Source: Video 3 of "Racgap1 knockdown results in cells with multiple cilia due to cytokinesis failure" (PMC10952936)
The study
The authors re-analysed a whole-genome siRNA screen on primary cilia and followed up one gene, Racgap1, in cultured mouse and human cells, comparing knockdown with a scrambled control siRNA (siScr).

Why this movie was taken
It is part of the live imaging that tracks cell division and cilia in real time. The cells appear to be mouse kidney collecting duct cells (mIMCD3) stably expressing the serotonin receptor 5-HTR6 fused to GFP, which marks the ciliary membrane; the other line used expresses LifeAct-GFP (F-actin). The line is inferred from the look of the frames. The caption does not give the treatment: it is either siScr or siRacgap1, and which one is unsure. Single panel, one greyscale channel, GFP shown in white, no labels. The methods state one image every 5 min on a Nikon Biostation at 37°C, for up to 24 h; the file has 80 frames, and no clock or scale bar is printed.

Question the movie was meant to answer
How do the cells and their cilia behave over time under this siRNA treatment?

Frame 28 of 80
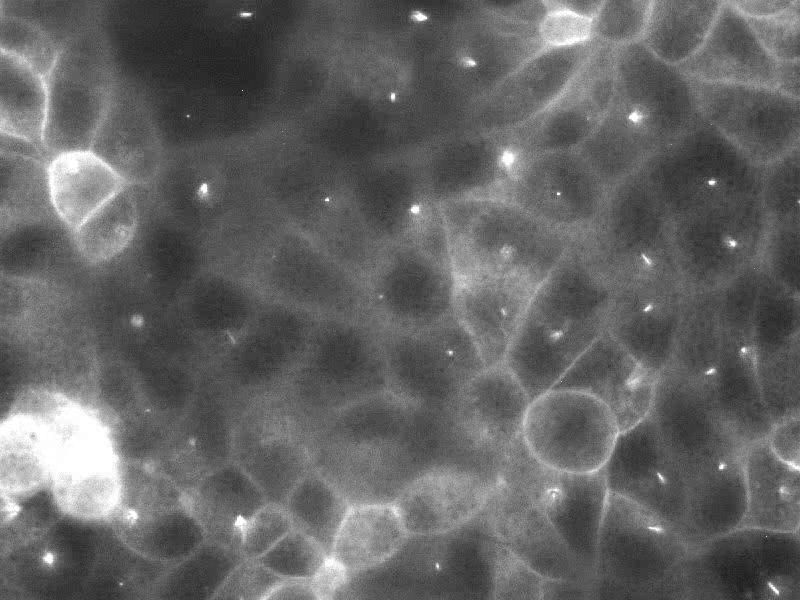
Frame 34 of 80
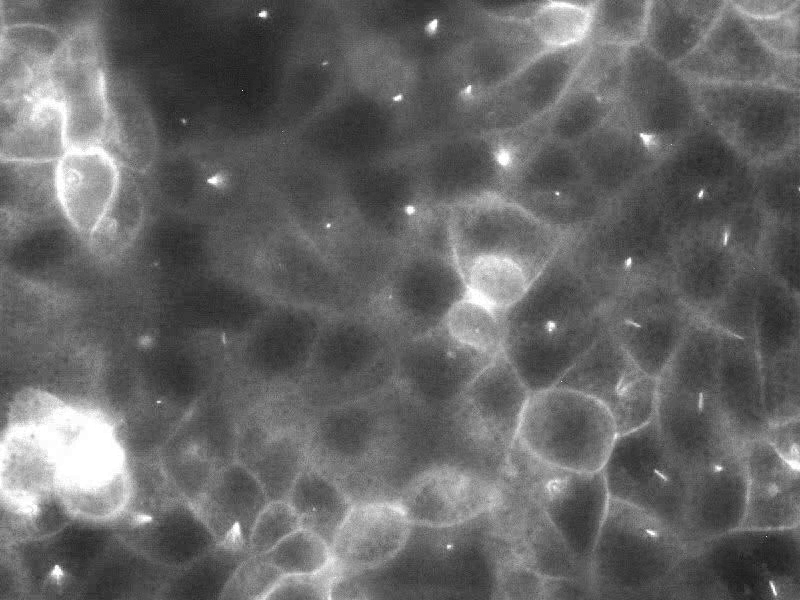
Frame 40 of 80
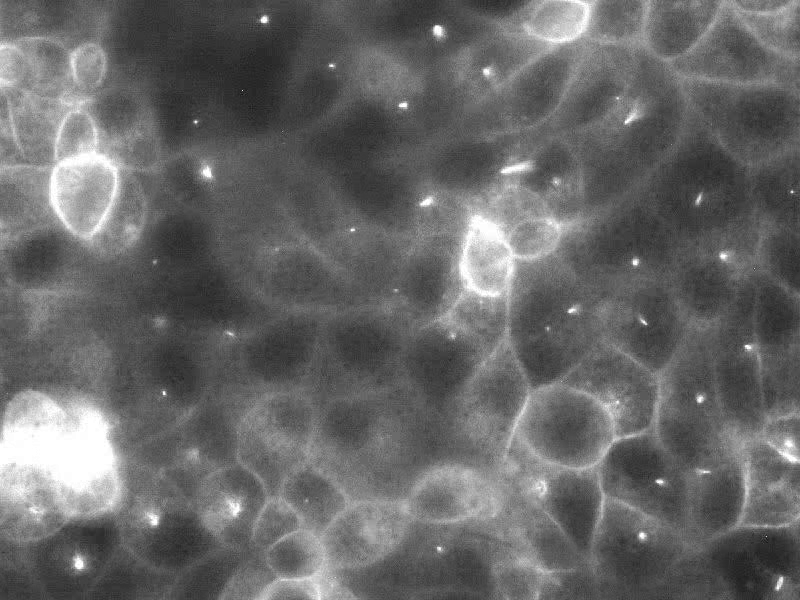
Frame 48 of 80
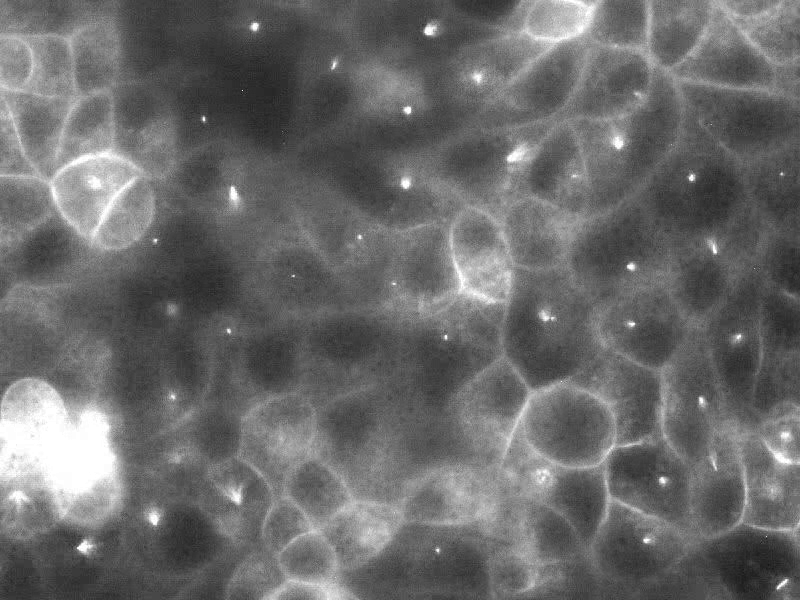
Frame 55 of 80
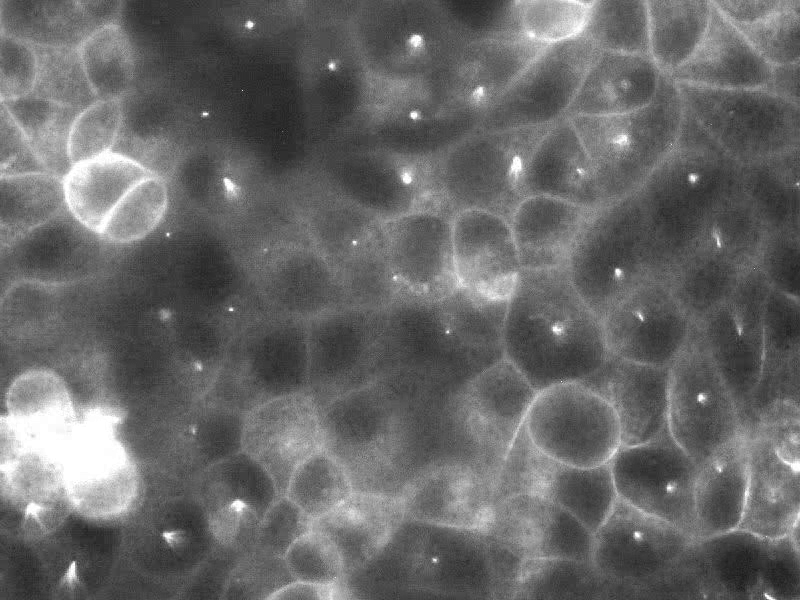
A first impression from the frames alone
Fan-shaped cilia show separate rays and open in different directions. Seen: certain cells repeatedly show fans in which distinct rays meet at one bright apex (clearest at frames 34, 48, 50 and 55). Fans in nearby cells of the same image can open in different directions. Notes attributed the movement mainly to fluid, but a shared flow should align neighbours. Inference: a single cilium may jump between preferred postures during exposure, its motion may be actively driven by its own cell, or several cilia may share a base region. The last would matter because failed cytokinesis can give extra centrioles. Known: active fluctuations of kidney-cell primary cilia have been described.

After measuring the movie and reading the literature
Fan-shaped cilia: mostly blur, rays unproven
In a control field of kidney cells the fan-shaped cilia point independently of their neighbours; clear separate rays stand out in only one or two of 19 tracked cilia, and out-of-focus optics can imitate most of them.

The test that would decide this, cilium and basal-body counts in short 3D exposures, cannot be run on this movie. One image every 5 min cannot tell several cilia from one that switches posture, and the bright apexes are nearly always saturated.

Primary cilia of kidney cells seen from below appear as dots, needles or fans. I tracked 19 of them through up to 80 frames. The fans are real and present from the first frame. They open independently: neighbours under 100 px apart are opposed as often as aligned, and field-wide alignment is far below what a clear common push gives when I add one. Each cilium remembers its direction for a frame or more. A steady shared flow is therefore not the main organiser, although a weak common bias remains. This does not show that cells drive the movement: apex and fan move together in three fan cells, but not across the 19, and two go the opposite way. Local flow, thermal motion and starting tilt stay open.

Separate rays are much rarer than described. Clear double rays recur in 1 of 19 cilia, at (233,500), in 10-16 of 79 fans; the other 18 have 0-4 each. By an all-round count, three or more rays appear in 11/80 frames there and 13/80 at (63,558), against 23/1249 in the other 17 and 1/80 in each null. Most other fans are smooth and many become needles in other frames, as expected for one cilium blurred by movement and defocus. A sister movie is stamped 1 s exposure; for this one it is inferred.

Does the one clear cell carry several cilia? Its rays look unequal and its ciliary signal is two to three times that of most others. But a simulated single cilium with ring-like defocus gives two rays nearly always and three or more in 8-10% of frames, close to the 14-16% observed. Width is not specific, and a still brighter cilium shows few rays. I hold several cilia at about 40%, defocus about 35%, posture switching about 20%.

The movie matches the control row of Fig. 6b, so Racgap1 knockdown is not the cause. The paper already shows diverging cilia from adjacent mother centrioles after knockdown (Figs 3, 4) and more than one cilium in about 6% or 16-19% of control RPE1 cells, depending on the assay. Moving, fluctuating primary cilia are also known. If real, what remains new is one live control cell; the finding is mostly ordinary.

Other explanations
Ring-shaped defocus of one tilted cilium: two bright edges in 93-100%, three or more in 8-10%; Video 4 shows ring-like out-of-focus spots. Against: unequal rays by eye, asymmetry not measured. About 35% for the multi-ray cell.
One cilium switching among postures during exposure: three postures gave three or more rays in 85%, two in 32%; a smooth sweep 0%. Cannot be separated from several cilia at 5 min intervals. About 20%.
Shared flow or stage motion as main organiser of direction: about 10%; against, independent neighbours and <1 px image shift. For, a weak static bias (resultant of mean directions 0.45 against about 0.20 by chance). Local flow and thermal motion are not excluded.
Active drive by the cell: untested, no inhibitor. Apex shift correlates with fan in three fan cells (0.26, 0.32, 0.41) but mean r over 19 is 0.05 and two are significantly negative (-0.40, -0.19). Contributory about 35%.
Compression artefact alone: under 5%; block texture is visible, noise 7.5 grey levels.

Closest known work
Nearest: PMC10952936 (source; passages and Figs 3-6 opened): multiple cilia from one base region, including a minority of controls; fixed RPE1 cells. Left as new, if real: one live mIMCD3 control cell whose tuft might splay over hours.
PMC7105448 (opened, passages): fluctuating primary cilia modelled with actomyosin-driven basal-body motion, citing Battle et al. 2015 (not read); trapped tips, no fans.
PMC3541541 (opened, passages): live MDCK cilia moving and adhering between cells; not a shared base.
PMC3555858 (search opening only): cilia bend, rotate at the base or hinge under flow.

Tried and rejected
Width as proof of several cilia: rejected, other cilia are as wide, and width tracks total signal (rho 0.63, p 0.005). All-round count of two or more rays: rejected, single synthetic cilium scores 97%. Forward detector misses synthetic three-ray fans (0%). Apex-fan coupling: positive in about half with the brightness-peak apex, mean r 0.05 with the far-edge apex; general rocking claim dropped. Unsaturated frames: 0 of 2 and 0 of 0 in the two candidate cells, not informative. Automatic following in Video 4 drifted to other structures, not used.

